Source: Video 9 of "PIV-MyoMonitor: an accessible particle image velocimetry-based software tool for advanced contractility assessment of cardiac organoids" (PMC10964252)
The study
The authors wrote software that measures motion in videos of beating human iPSC-derived heart models, by matching small image windows between consecutive frames, and tried it on single cells, monolayers, engineered tissues and organoids.

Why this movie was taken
It most likely shows the single-cell model (identified from file order and text; the file has no caption). One iPSC-derived cardiomyocyte, about day 30, untreated, sits on a 10 kPa polyacrylamide gel with micropatterned Matrigel giving a 7:1 shape. This is a computed heatmap, not a direct image: each block's colour is the local displacement speed, from dark blue (0) to dark red (above 200; units not printed, probably µm/s). There is no fluorescent marker and no cell outline is drawn. Single panel, frame number above, colour bar at right. The single-cell recordings were made at 150 frames per second; no clock or scale bar is shown.

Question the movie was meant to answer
When does motion occur in the imaged field, where, and how fast is it?

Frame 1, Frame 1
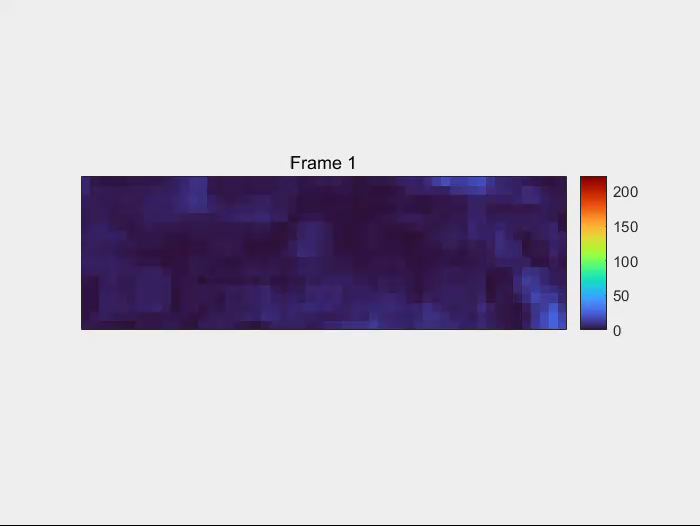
The cardiomyocyte is at rest between beats: speeds across the mapped field sit near zero, with no coherent band of motion along its long axis. Small patches near one end and along one long edge reach only about 15 to 25 on a scale topping 200. They are scattered rather than organised, so they are probably matching noise or slight residual drift, not contraction.

The system is a single human iPSC-derived heart cell, held in an elongated shape by Matrigel on a gel about as stiff as heart muscle; the pattern is 7:1, but the cell looks closer to 4:1 in a matching bright-field recording. In such cells, elongation is known to align myofibrils lengthwise. An action potential opens L-type calcium channels, the entering calcium releases more from the sarcoplasmic reticulum, and calcium bound to troponin lets myosin pull on actin. The sarcomeres shorten, drawing the adhered ends inward against the gel; SERCA and the sodium-calcium exchanger then clear calcium, and the stretched gel and titin help the cell re-lengthen.

Because the map shows speed without direction, shortening and re-lengthening should each raise the signal, while a fully contracted but momentarily still cell would also look quiet. The bright-field recording shows the cell extended here, so this quiet is relaxation. The movie tests when, where and how fast this cell moves.

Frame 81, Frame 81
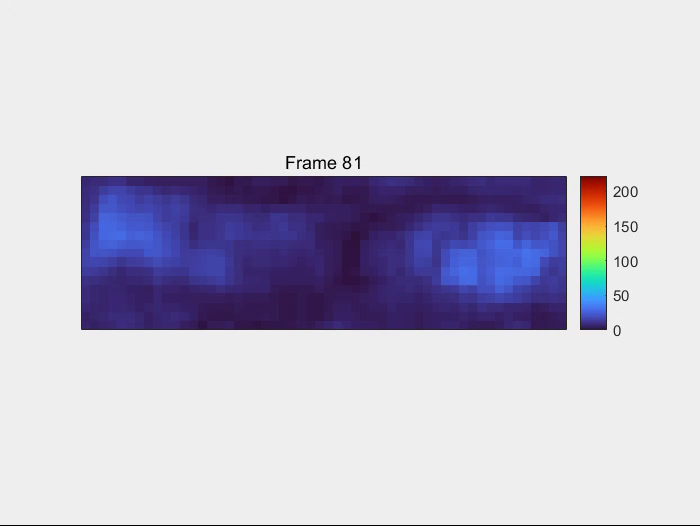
The cardiomyocyte has begun a beat after a long rest. It stays near zero, with only shifting weak patches, until about frame 77. Coherent motion appears at 79, and by frame 81 two regions, one toward each end, move at roughly 25 to 30, separated by a nearly still zone slightly off the cell's middle.

This pattern fits myofibrils shortening lengthwise: each sarcomere's small shortening adds to the next, so material farther from the still point moves faster. The matching bright-field recording shows both ends moving inward, so this is shortening and not re-lengthening. Both halves are moving in the same frame, as expected if one action potential triggers calcium release almost simultaneously along the cell. The off-centre still zone lies beside the nucleus, over a cluster of granules next to it. A stiff nuclear region could contribute, as could uneven adhesion or myofibril content, but the map measures none of these.

If every camera frame was mapped, rest lasted at least 0.5 s and both halves began moving within one sampled step, about 13 ms.

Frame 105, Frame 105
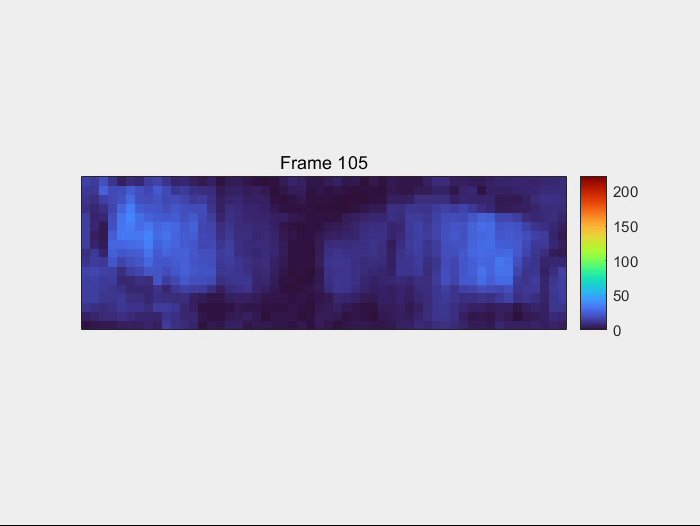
The cardiomyocyte has passed its fastest shortening and is slowing toward peak contraction. Both end regions speed up together; one climbs to about 95 at frames 89–93, the other to about 60 around frames 91–95. Both are back near 30–35 by frame 105. At 150 frames per second, the surge and slowdown span about 0.16 s.

Slowing does not yet mean relaxing: in the matching bright-field recording both ends are still moving inward at frame 105. As the ends pull in, the gel resists harder, and muscle is known to shorten more slowly under greater load; falling calcium may add to this. The fast regions' outer margins also lie slightly farther inward, as shortening should make them.

The still zone has crossed to the other side of the middle, away from the nucleus. A stiff nucleus or one fixed anchorage therefore cannot set it alone; a changing balance of pull between the halves probably does. The difference in peak speed between the ends should not be read as stronger myofibrils or weaker adhesion at one end, because the ends move inward at nearly equal speed in the bright-field recording; uneven window matching probably exaggerates it here.

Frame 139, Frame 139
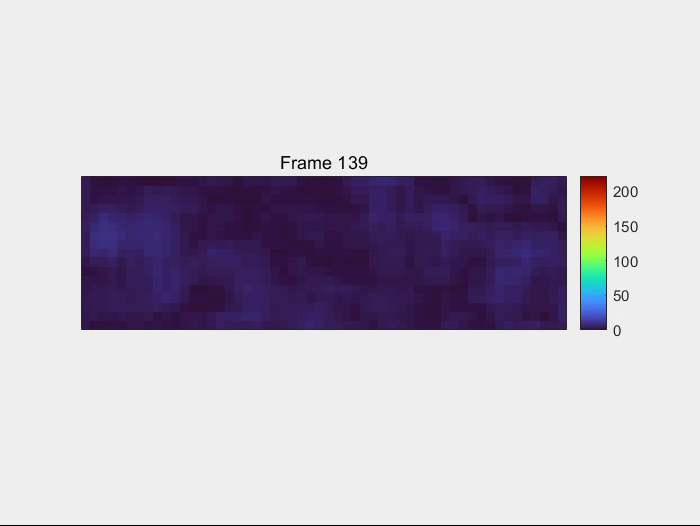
The cardiomyocyte has reached peak shortening, reversed and re-lengthened, and it is now back at rest. Both ends slow to near-stillness by frames 115–117, the turning point. They then move together again at about 50 by frame 121, reach roughly 150–170 by frames 125–129, fall to about 35–50 by frame 133, and are nearly still at 139.

The matching bright-field recording shows both ends moving outward during this second surge, so it is re-lengthening rather than a second beat. At 150 frames per second it lasts about 0.15 s, shorter and faster than shortening.

The turn is not a complete standstill. At frames 115–117 the inner cell, on the side away from the nucleus, moves at about 5 while the ends nearly stop; in the bright-field recording it is already moving outward as the ends finish moving in. Motion is then broad at 121, but by 129 the ends carry most of it. In isolated cardiac myofibrils, relaxation starts slowly, then accelerates after a few weaker sarcomeres suddenly give (PMC7932984). Something similar probably happens here: as SERCA and sodium-calcium exchange lower calcium, cross-bridges detach, and the strained gel and compressed titin recoil.

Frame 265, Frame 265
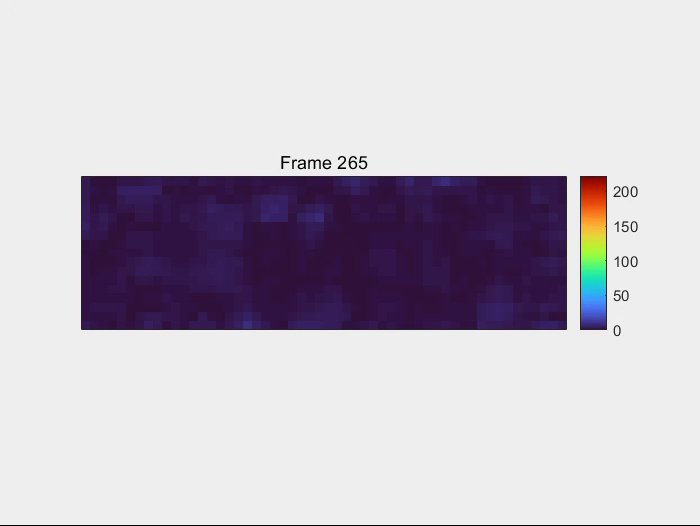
The cardiomyocyte stays mechanically at rest through the 0.84 s between frames 139 and 265, assuming 150 frames per second. It shows only weak, shifting patches with no paired motion at its ends. The previous beat's motion lasted about 0.4 s, so a similar beat would not have gone unseen here. This long quiet after the second surge strengthens the reading of two surges as one beat, shortening then re-lengthening, with the relaxed state on either side.

The map cannot show calcium or voltage, so stillness does not mean the cell is inactive. In resting heart cells, SERCA keeps the sarcoplasmic reticulum loaded and calcium channels recover for the next action potential. iPSC-derived cardiomyocytes also often drift toward threshold by themselves, because they have little stabilizing inward-rectifier potassium current; whether this cell is spontaneous or paced is unknown. At least 1.2 s has passed since the beat began, so this beat-to-beat interval corresponds to under about 50 beats per minute.

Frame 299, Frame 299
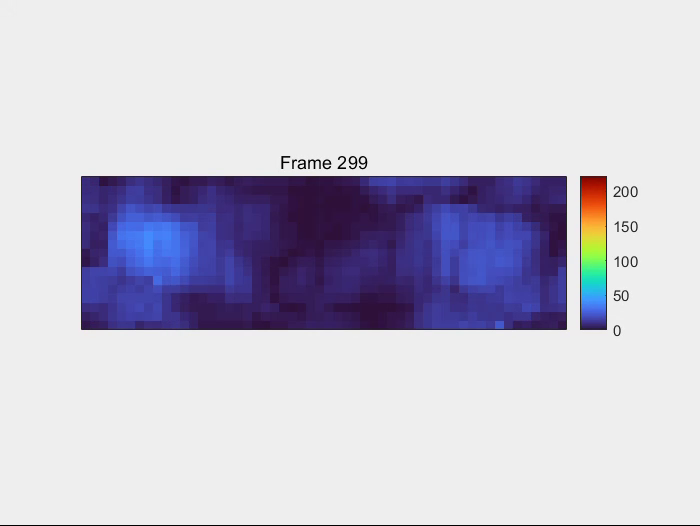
The cardiomyocyte has started a second beat and is slowing toward peak contraction. It is almost still at frame 271, both ends move at about 15 by 273 and at 30–40 by 277. One reaches about 80–95 by 281–285 and the other about 55–60, and they slow to roughly 40 and 20 by 299. Near-stillness at reversal has not appeared yet. The fast regions shift inward from both ends, as expected if shortening myofibrils carry the cell material with them, and the matching bright-field recording confirms inward motion.

The two onsets are about 1.29 s apart at 150 frames per second, or about 46 beats per minute. Two beats cannot show whether pacing or the cell's own pacemaker currents set that interval.

The same end reads faster again, and the still zone again drifts toward it. The drift is real, since it also appears in the bright-field recording, but the speed difference is not: the two ends close in at nearly the same speed there. Repetition of the reading therefore points to a fixed local matching effect, not to unequal myofibrils. Similar speeds to the first beat suggest that calcium release and force generation recovered during rest, though neither is measured here.

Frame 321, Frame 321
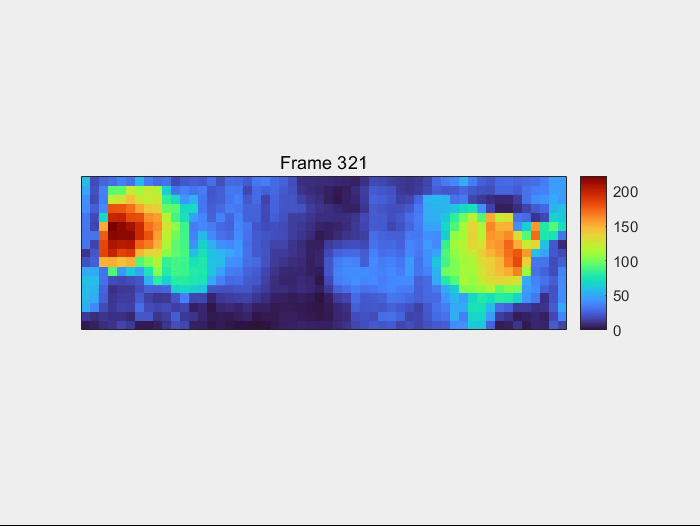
The cardiomyocyte has reached peak shortening in its second beat and is now re-lengthening fast, with both ends moving outward in the matching bright-field recording. Its ends slow to near-stillness by frames 309–311, about 0.25 s after onset as in the first beat. They stir at 313, move at about 80–90 by 317, and by 321 reach about 220 at one end and 180 at the other, at least twice the speeds seen in shortening. As in the first beat, this slow-then-fast release probably reflects cross-bridges detaching as calcium falls, then stored strain being released.

Lengthening begins in the inner cell. At 311 inner material moves at about 5 while the ends are almost still, and at 317 speed rises gradually from the middle outward. By 321 the inner cell moves no faster while both ends surge, so stretching has shifted toward the ends. Inner segments therefore probably yield first and end segments fastest, although sarcomeres are not resolved.

The two ends recoil at nearly the same speed in the bright-field recording, so the higher reading at one end, and its increase over the last beat, are probably local rather than a stronger recoil of the whole end.

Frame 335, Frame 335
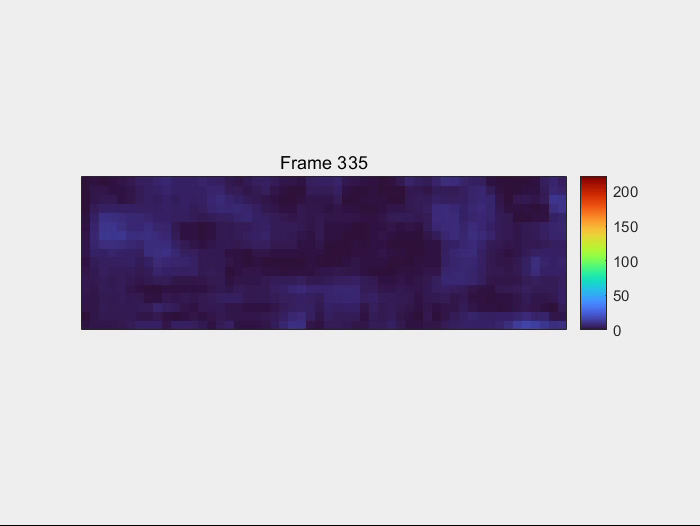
The cardiomyocyte has finished re-lengthening and returned to rest, completing its second beat. Its ends slow together from about 175–185 at frame 323 to 105–125 at 325 and 20–40 at 329, and are almost still by 333. From reversal to rest takes about 0.15 s, and the whole beat about 0.4 s, much like the first.

The fast regions shrink toward the cell's tips through 325 while the inner cell barely moves. The matching bright-field recording shows the same narrowing: inner segments take about half of the lengthening at 323 but only about a third by 327. Window mismatch alone therefore does not create it, and end segments are probably the last to extend, but sarcomeres are not resolved.

The cell returns close to its starting length: landmarks near both ends come back to within about a tenth of their excursion in the bright-field recording. The map's summed speeds do not balance as well, shortening giving about 80% of re-lengthening at one end and 67% at the other, so the map probably under-reads slow shortening, more so at one end. No rebound appears, probably because recoil from gel and titin is spent against viscous drag.

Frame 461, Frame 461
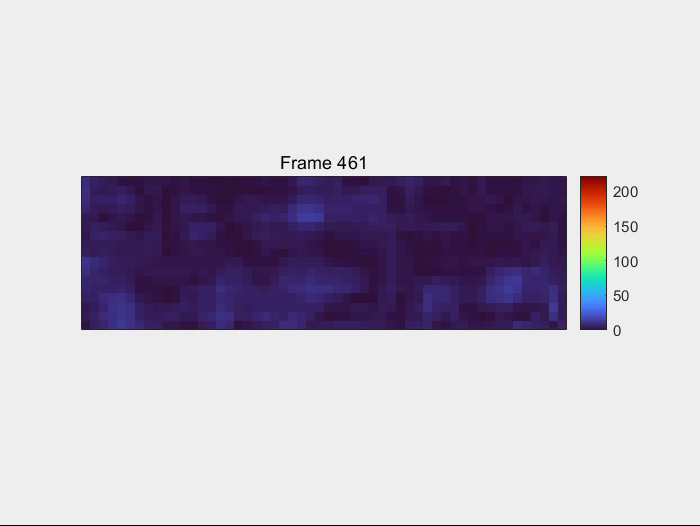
The cardiomyocyte stays mechanically at rest for another 0.84 s, assuming 150 frames per second, with only weak, shifting patches and no paired motion at its ends. A beat lasting about 0.4 s would have shown up. By frame 461, about 1.25 s have passed since the second onset, so the cell has not fired early; if the first interval repeats, the next beat should begin around frame 467. The patches at 461, about 10–13, are too weak and scattered to count as that onset.

The quiet also bears on calcium handling. In other heart cells, an overloaded sarcoplasmic reticulum can leak calcium between beats, causing aftercontractions or slow waves of local shortening. Neither is evident here: a faint band of about 8 across one half at 441 is gone, rather than displaced, by 461. This suggests that diastolic calcium is well controlled, though leaks too small to move the cell would go undetected.

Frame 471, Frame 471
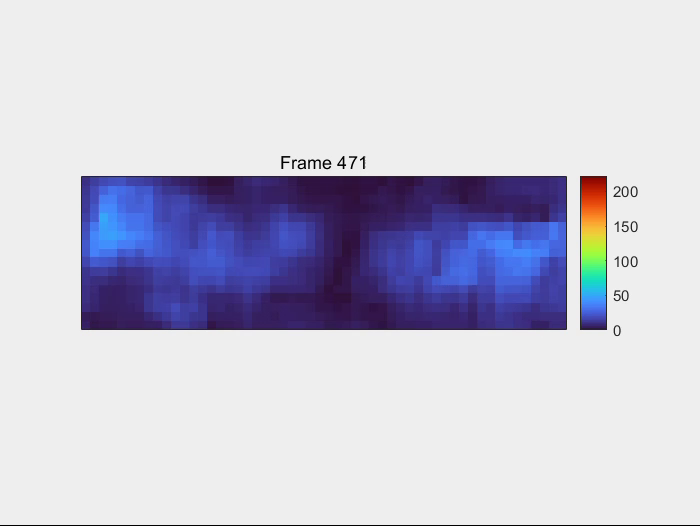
The cardiomyocyte has started its third beat and is in early shortening. It is quiet at frame 465, both ends move at about 20 by 469, and they reach about 40–50 by 471; the matching bright-field recording shows both moving inward. The two halves start within the same 27 ms. Spontaneous calcium waves in other heart cells travel at roughly 30–120 µm/s (PMC8706945) and would recruit one end well before the other, so a single action potential triggering release along the whole cell fits better.

The onset falls about 1.30 s after the second, as predicted and close to the previous interval. Such regularity fits either electrical pacing or a stable intrinsic pacemaker.

Speed again rises from a still zone slightly off the middle, beside the nucleus, toward both ends. In the bright-field recording the shorter, nuclear half moves as fast as the other or slightly faster at this moment, so early shortening is not simply proportional to the length of each half. Because the still point begins in the same place as in the earlier beats, that early balance of pull is probably a lasting feature of the cell.

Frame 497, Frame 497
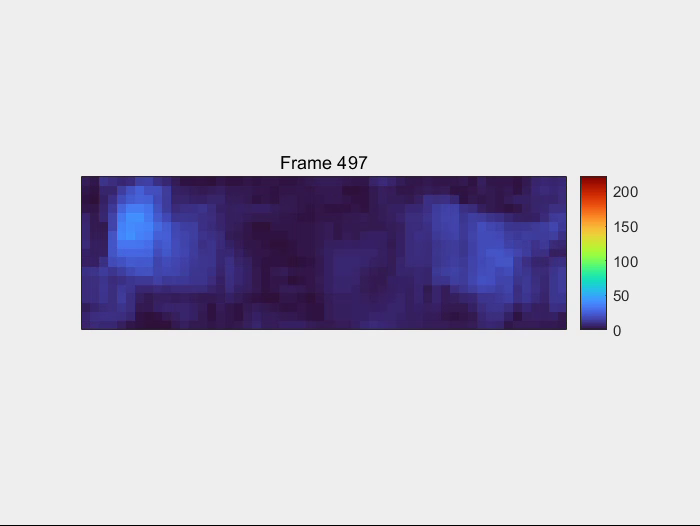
The cardiomyocyte has passed its fastest shortening in the third beat and is slowing toward peak contraction. The end that reads faster reaches about 75–90 by frames 475–481, the other about 60, and they slow to roughly 40 and 20 by 497. The fast regions' outer margins shift inward, supporting continued shortening, and near-stillness at reversal has not yet appeared. About 0.2 s after onset, this matches the earlier beats, so activation and load are probably similar each time.

Inner and outer segments share the shortening steadily. The inner cell always moves more slowly than the ends, because it lies near the still point, but its share of the length change holds at about half from 477 to 495. Inner and outer sarcomeres therefore probably approach force balance together as load builds and calcium falls.

The still zone leaves the region beside the nucleus and reaches its new place on the other side of the middle by about 477. The matching bright-field recording shows the same drift with both ends closing in at nearly equal speed, so it does not require one end to pull harder overall; timing of activation along the cell could produce it.

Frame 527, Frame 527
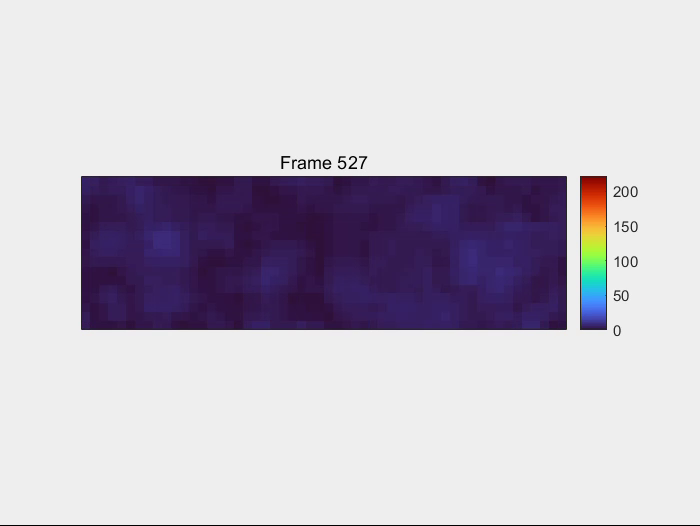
The cardiomyocyte has reached peak shortening, re-lengthened and returned to rest, completing its third beat. Its ends are almost still by frames 503–505, stir at about 20 by 507, move at about 150 by 513 and 165–190 by 515–517, then slow to about 50 at 521 and stop by 527. At 150 frames per second the whole beat again takes about 0.4 s, so calcium release and removal are probably similar each time.

Lengthening begins in the inner cell. At 505 inner material on the side away from the nucleus moves at about 6 while the ends are slower, and the matching bright-field recording shows it already moving outward while the ends creep in. At 507 motion is weak but broad, reaching well into the inner cell; by 517 the inner cell is slow and the tips carry most of the speed. Inner segments therefore probably yield first, and the stretching then concentrates toward the ends.

The two ends recoil almost equally, in the map and in the bright-field recording. They also travel similar distances, so stored strain is probably similar at both ends.

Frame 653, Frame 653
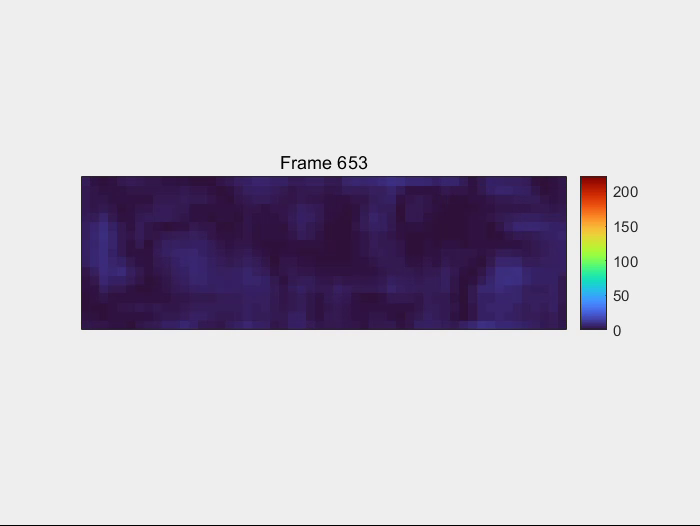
The cardiomyocyte stays mechanically at rest for a third long pause, about 0.84 s at 150 frames per second. Only weak, shifting patches appear, and none grows into paired motion at the ends. Brief spots of about 13–20 at the field margins around frames 549 and 611 do not persist or spread, so they are more likely matching errors than local contractions. As in the earlier pauses, there is no sign of an aftercontraction or a travelling wave.

The cell spends only about 0.4 s of each roughly 1.3 s cycle moving. In heart cells generally, such a long diastole gives SERCA time to refill the sarcoplasmic reticulum and release channels time to recover, which probably helps keep successive beats alike.

If the last interval repeats, the fourth beat should begin around frames 661–666. At 653, both ends carry faint patches of about 9, but these are no stronger than resting flicker, so onset cannot yet be claimed.

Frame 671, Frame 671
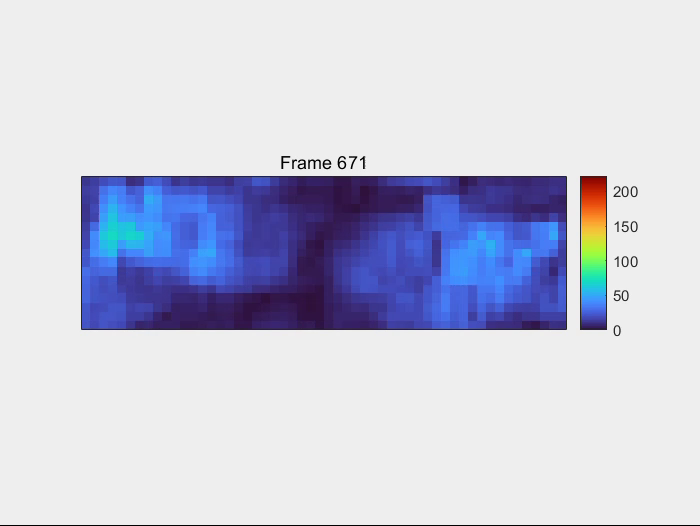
The cardiomyocyte has started its fourth beat and is speeding up in early shortening, with both ends moving inward in the matching bright-field recording. The faint patches at 653 disappear, and the cell is quiet at 661. Weak motion of just under 20 then appears in both halves at 665, and by 671 one end reaches about 70 and the other about 50. Because both halves start together, a single action potential still fits best. The steep rise from 665 to 669 probably reflects rapid recruitment of cross-bridges, since calcium on troponin and already bound myosins are known to help open more actin sites.

This onset follows the third by about 1.31 s at 150 frames per second. The three intervals are 1.29–1.31 s, or about 46 beats per minute. Agreement within about 1% shows a very steady rhythm, but it still fits either pacing or a steady intrinsic pacemaker.

Between 667 and 673 the still zone shifts from beside the nucleus across the middle, within 70 ms of onset. The bright-field recording shows this shift too, while its two ends keep nearly equal speeds. The balance of pull inside the cell therefore changes during early force rise, before much gel load should have built.

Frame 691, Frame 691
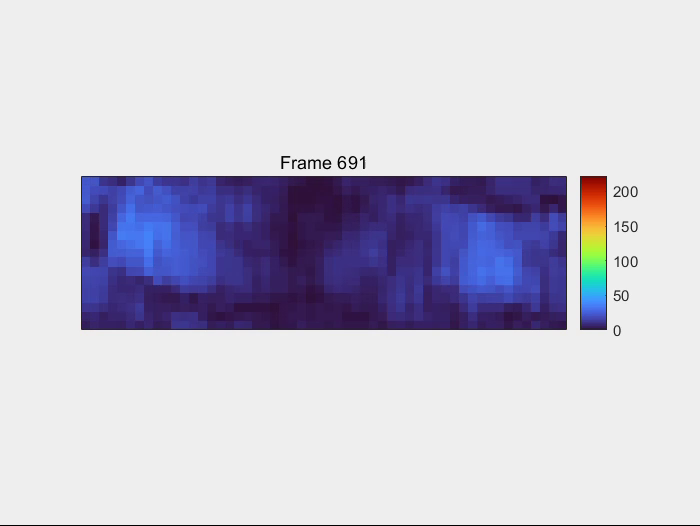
The cardiomyocyte passes its fastest shortening in the fourth beat and slows toward peak contraction. One end reads about 80-85 at its peak and the other about 60-70 around frames 673-677, and both fall to roughly 30-35 by 691. The outer margins of the fast regions shift inward, and near-stillness has not yet appeared. If earlier timing holds, reversal should come around frames 699-703.

Peak shortening speeds at the faster-reading end have now been about 95, 95, 90 and 85, with no strong-weak alternation. Such alternans appears in other heart cells when calcium release or reuptake does not recover fully between beats. Its absence suggests full recovery at this rate, though four sampled peaks could hide a small difference.

Inner and outer segments again share the shortening about equally as the cell slows. The map's two ends become equal by 691, and in the matching bright-field recording they are nearly equal throughout. Neither growing gel load nor faster activation at one end is therefore needed to explain the difference at peak speed, which is probably mostly uneven window matching.

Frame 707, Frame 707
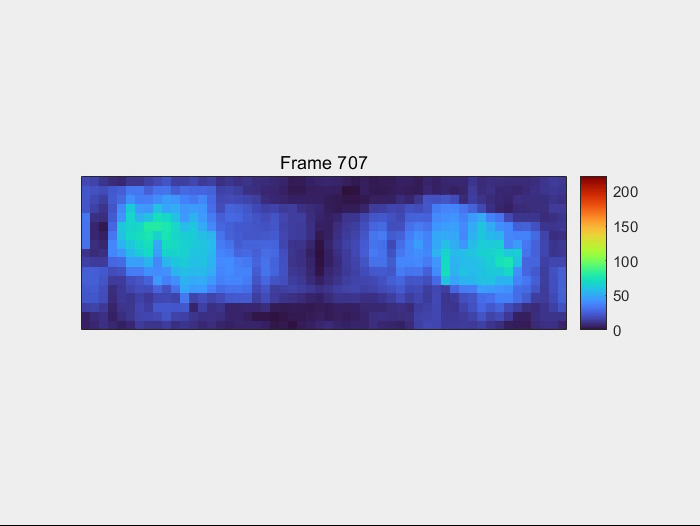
The cardiomyocyte reaches peak shortening in its fourth beat, reverses and is now accelerating into re-lengthening. Its ends slow from about 30 at frame 693 to near-stillness at 699-701, about 0.24 s after onset. Both then move at about 35-45 by 705 and 75-90 by 707, roughly doubling in 13 ms. So brief a pause suggests no sustained plateau: cross-bridge force probably falls below the gel's and titin's recoil soon after peak.

The pause is only at the ends. A faint patch near the middle, on the side away from the nucleus, strengthens from 701 to 703, and in the matching bright-field recording this inner material is already moving outward while the ends still creep inward. At 705, speed rises steeply beside the central still zone, then flattens toward the ends; by 707 a second steep rise appears farther out. Because a speed gradient along the cell reflects local stretching, inner segments lengthen first, with outer ones joining within tens of milliseconds. Inner sarcomeres may therefore be stretched by neighbours that are still contracting, though single sarcomeres are not resolved.

The ends recoil nearly equally around a central still zone, as expected from similar stored strain at both ends.

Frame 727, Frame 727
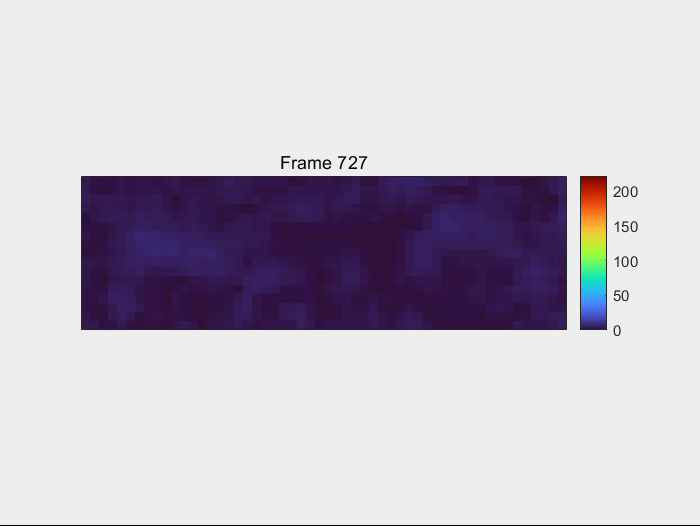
The cardiomyocyte has finished re-lengthening and is back at rest, completing its fourth beat. Both ends accelerate to about 130-140 by frame 709 and 165-175 by 713, fall to about 90 and 60 at most by 717, and are nearly still by 725. Re-lengthening takes about 0.16 s and the whole beat about 0.4 s, as before, with no rebound.

The inner cell slows while the ends are still speeding up. Between 709 and 713, each fast region's inner margin moves well outward while its outer margin barely shifts, so this is not simply material being carried along. The zone of stretching has probably moved toward the tips. In isolated myofibrils, sarcomere yielding spreads from one sarcomere to the next, and something similar could explain this sequence.

Motion of 50-100 also appears along one long edge near both ends. It may be recoiling gel or matching error.

